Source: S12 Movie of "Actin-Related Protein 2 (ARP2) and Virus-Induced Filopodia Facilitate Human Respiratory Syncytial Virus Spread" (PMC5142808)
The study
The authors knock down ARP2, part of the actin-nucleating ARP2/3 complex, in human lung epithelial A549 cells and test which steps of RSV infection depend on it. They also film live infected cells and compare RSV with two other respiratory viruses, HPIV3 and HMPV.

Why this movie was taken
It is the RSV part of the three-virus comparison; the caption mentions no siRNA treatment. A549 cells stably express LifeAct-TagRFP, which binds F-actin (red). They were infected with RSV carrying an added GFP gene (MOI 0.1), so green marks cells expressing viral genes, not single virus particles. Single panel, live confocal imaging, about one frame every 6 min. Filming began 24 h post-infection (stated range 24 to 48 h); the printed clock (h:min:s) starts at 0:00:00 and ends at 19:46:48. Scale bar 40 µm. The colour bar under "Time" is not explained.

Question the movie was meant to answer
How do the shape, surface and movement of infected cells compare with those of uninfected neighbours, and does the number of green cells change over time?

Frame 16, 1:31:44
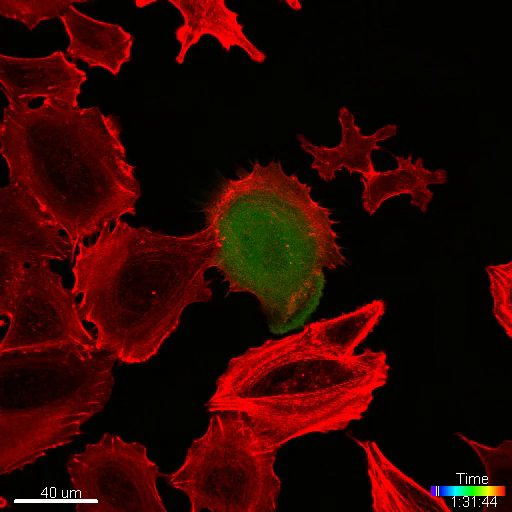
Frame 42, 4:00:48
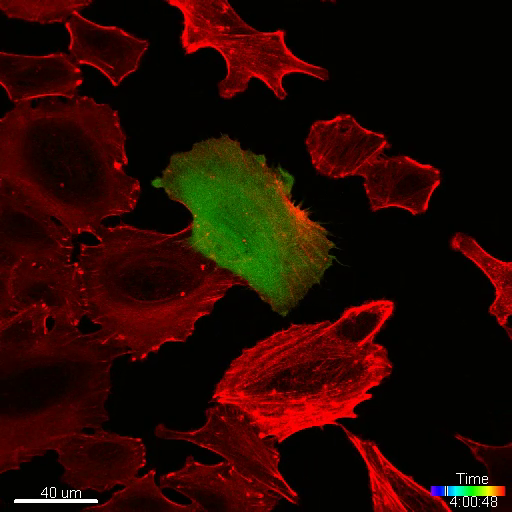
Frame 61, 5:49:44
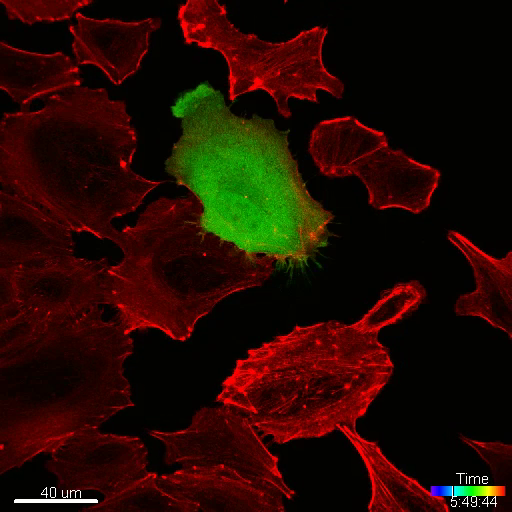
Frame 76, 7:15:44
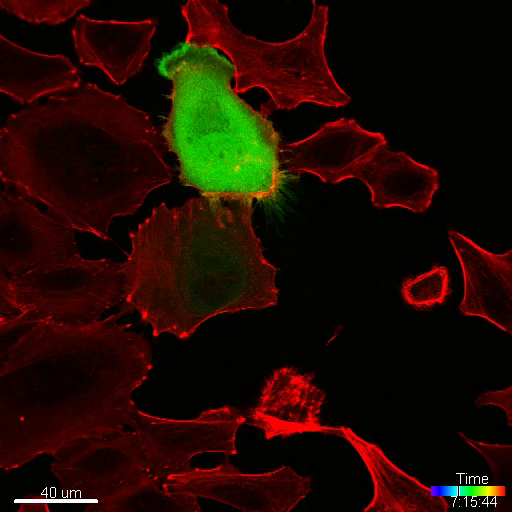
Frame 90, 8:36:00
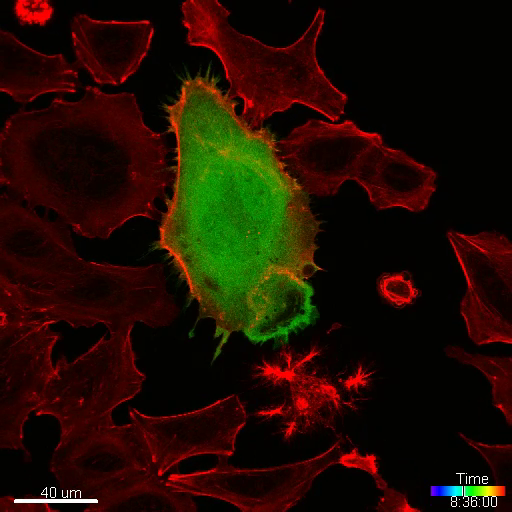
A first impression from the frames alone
Ruffles of the infected cell are GFP-rich but unexpectedly poor in LifeAct signal. Seen: lobes in frames 6, 12, 16, 18, 30, 53, 83, 90, 112, 123, 130 and 141 show clear GFP, often a brighter rim, with little LifeAct, while LifeAct gathers behind them or at the opposite margin. Known: branched-actin lamellipodia and ruffles usually label with LifeAct, and soluble GFP should be weak in thin sheets. Inference: the rims may be folded and thick, the filaments may be sparse, very dynamic or poorly bound by LifeAct, the probe may be held on stable bundles, or some lobes may begin as bleb-like membrane bulges. Strong GFP display and LifeAct bleaching could also mask the signal. This bears directly on reading these structures as ARP2/3-driven.

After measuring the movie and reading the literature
Cell lobes bright in GFP, poor in LifeAct
Short-lived lobes pushed out by one RSV-infected lung cell, and by the fused cell it became, are full of green cytoplasm but carry about half as much of the red actin probe as the rest of the cell edge; red-poor lobes also occur in a movie of uninfected cells, so the virus is not required, but whether infection strengthens the effect is open.

Two limits first. No movie opened tests ARP2/3 in these lobes, and the comparison with uninfected cells came out mixed.

The infected cell in S12, and the syncytium it becomes, repeatedly throws out lobes, ruffles and cup-like folds that are bright with soluble GFP and dim in LifeAct-TagRFP. To avoid choosing lobes by red colour, I took area newly gained by the green outline and compared its core with the edge that was not protruding. Over 225 events from this one cell/syncytium, red was 0.49 of edge level (lower in 91%), green 1.36 and red/green 0.36; 53% were both at least as green as the edge and below 0.6 of its red. Simulated chroma compression adds red to dim areas under bright green, so the codec does not explain it.

The lobes are not emptier of LifeAct than the cell interior: red/green is 1.16 of body. The quiet, filopodia-bearing margin is enriched, at 3.2 times body. Lobes look like cytosol with little extra bound probe.

Infection is not required: in mock S3, lobes have 0.28 of edge red, lower in 97% of 276 events. But S3 has no volume marker, so thinness may contribute. Against a pure cell-line effect, uninfected cells inside the four virus movies show weaker deficits (0.89, 0.66, 0.91, 0.94) than infected cells scored from red (0.62, 0.55, 0.84, 0.68) in S12, S5, S13 and S14. The masks are not matched, so this is a lead only. Against an RSV-typical state, the strong form is 5% of 207 events in RSV movie S5, where red/green is 0.86 of edge and most of the deficit follows volume.

The bright rims are best read as folded, cytosol-filled ruffles. In one sequence, rings at frames 88-91 precede dark vacuoles at 91-93; macropinosome closure is inferred. Part of the frame-90 cup is LifeAct-bright. Persisting area gains red, but in S12 partly with volume. Slow probe loading is unlikely, as LifeAct exchanges in about half a second and is reported to accumulate in lamellipodia (PMC10976963). Probe competition with bundles, or truly sparse actin, remain untested.

The source paper uses S12 for motility and spread and leaves lamellipodia aside; Figs 7-10 and S4 do not show the contrast. Fig 6C and S3 Fig were not opened. Unequal labelling by actin probes is known. The practical point is modest: LifeAct alone may under-report protrusions in this clone, including in Fig 9.

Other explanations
1. Truly F-actin-sparse or bleb-like bulges. For: red/green close to interior level, rounded lobes at frames 12 and 30. Against: scalloped sheet-like rims, cups, vacuoles. Untested: no phalloidin or membrane marker. About 0.2.
2. Infection-associated change in actin or ruffling. For: infected cells show a larger red deficit than uninfected cells in 4 of 4 virus movies with the red-defined mask (masks not matched). Against: mock S3 shows it strongly (0.28, n=276); strong joint form is 5% of 207 events in RSV movie S5. Not RSV-only, since HMPV cells show it (0.59 with the green mask, n=105). About 0.15.
3. Time or depth offset between channels. Against: no displaced red copy of lobes; faint red coincides with green outline, judged by eye. A small focus offset is not excluded. About 0.05.
4. Slow LifeAct loading. Against: half-recovery about 0.5 s in lamellipodia in another cell type (PMC10976963) against 6-min frames. Competition for limited probe by bundles remains possible. About 0.03.
5. Codec or display masking. Against: simulation and separate-channel views. About 0.03 as main cause.
Remainder: something else.

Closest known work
PMC10976963 (opened in passages) is nearest: actin probes label structures unequally; LifeAct gave lower protruding-edge/interior ratios than two DARPins in U2OS. Same: contrast between protrusions and stable actin depends on the probe. Different: no virus, no GFP volume marker; that paper also says LifeAct accumulates in lamellipodia, opposite in direction to these lobes. Left as new: only the measured red/green contrast in the lobes of one RSV-infected A549 cell and its syncytium.
PMC8781601 (opened in passages): review of ARP2/3 in RSV; lamellipodia and filopodia in general, no LifeAct-poor ruffles in the passages found.
PMC5142808 (source, opened in passages): lamellipodia noted, not studied.
Not opened, abstract openings only: PMC6397297 (LifeAct dose artefacts), PMC3623752 (RSV macropinocytic entry), PMC11507850 (ruffles review).

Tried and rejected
Lobe picking that partly required low red was circular and replaced by protrusion-only selection. A check returned no output and is not used. Whole new-area ratios include blurred outline and whole-cell movement; core pixels were used only for S12, S3 and S5, so S13 (0.89) and S14 (0.59) are less strict. My first claim, that the effect is mainly cell-line behaviour and not RSV, was too strong: the within-movie uninfected cells do not show it as clearly, so it is narrowed to 'infection is not required'. Codec loss and slow LifeAct exchange were checked and rejected as main causes. ARP2-knockdown movies were not opened.

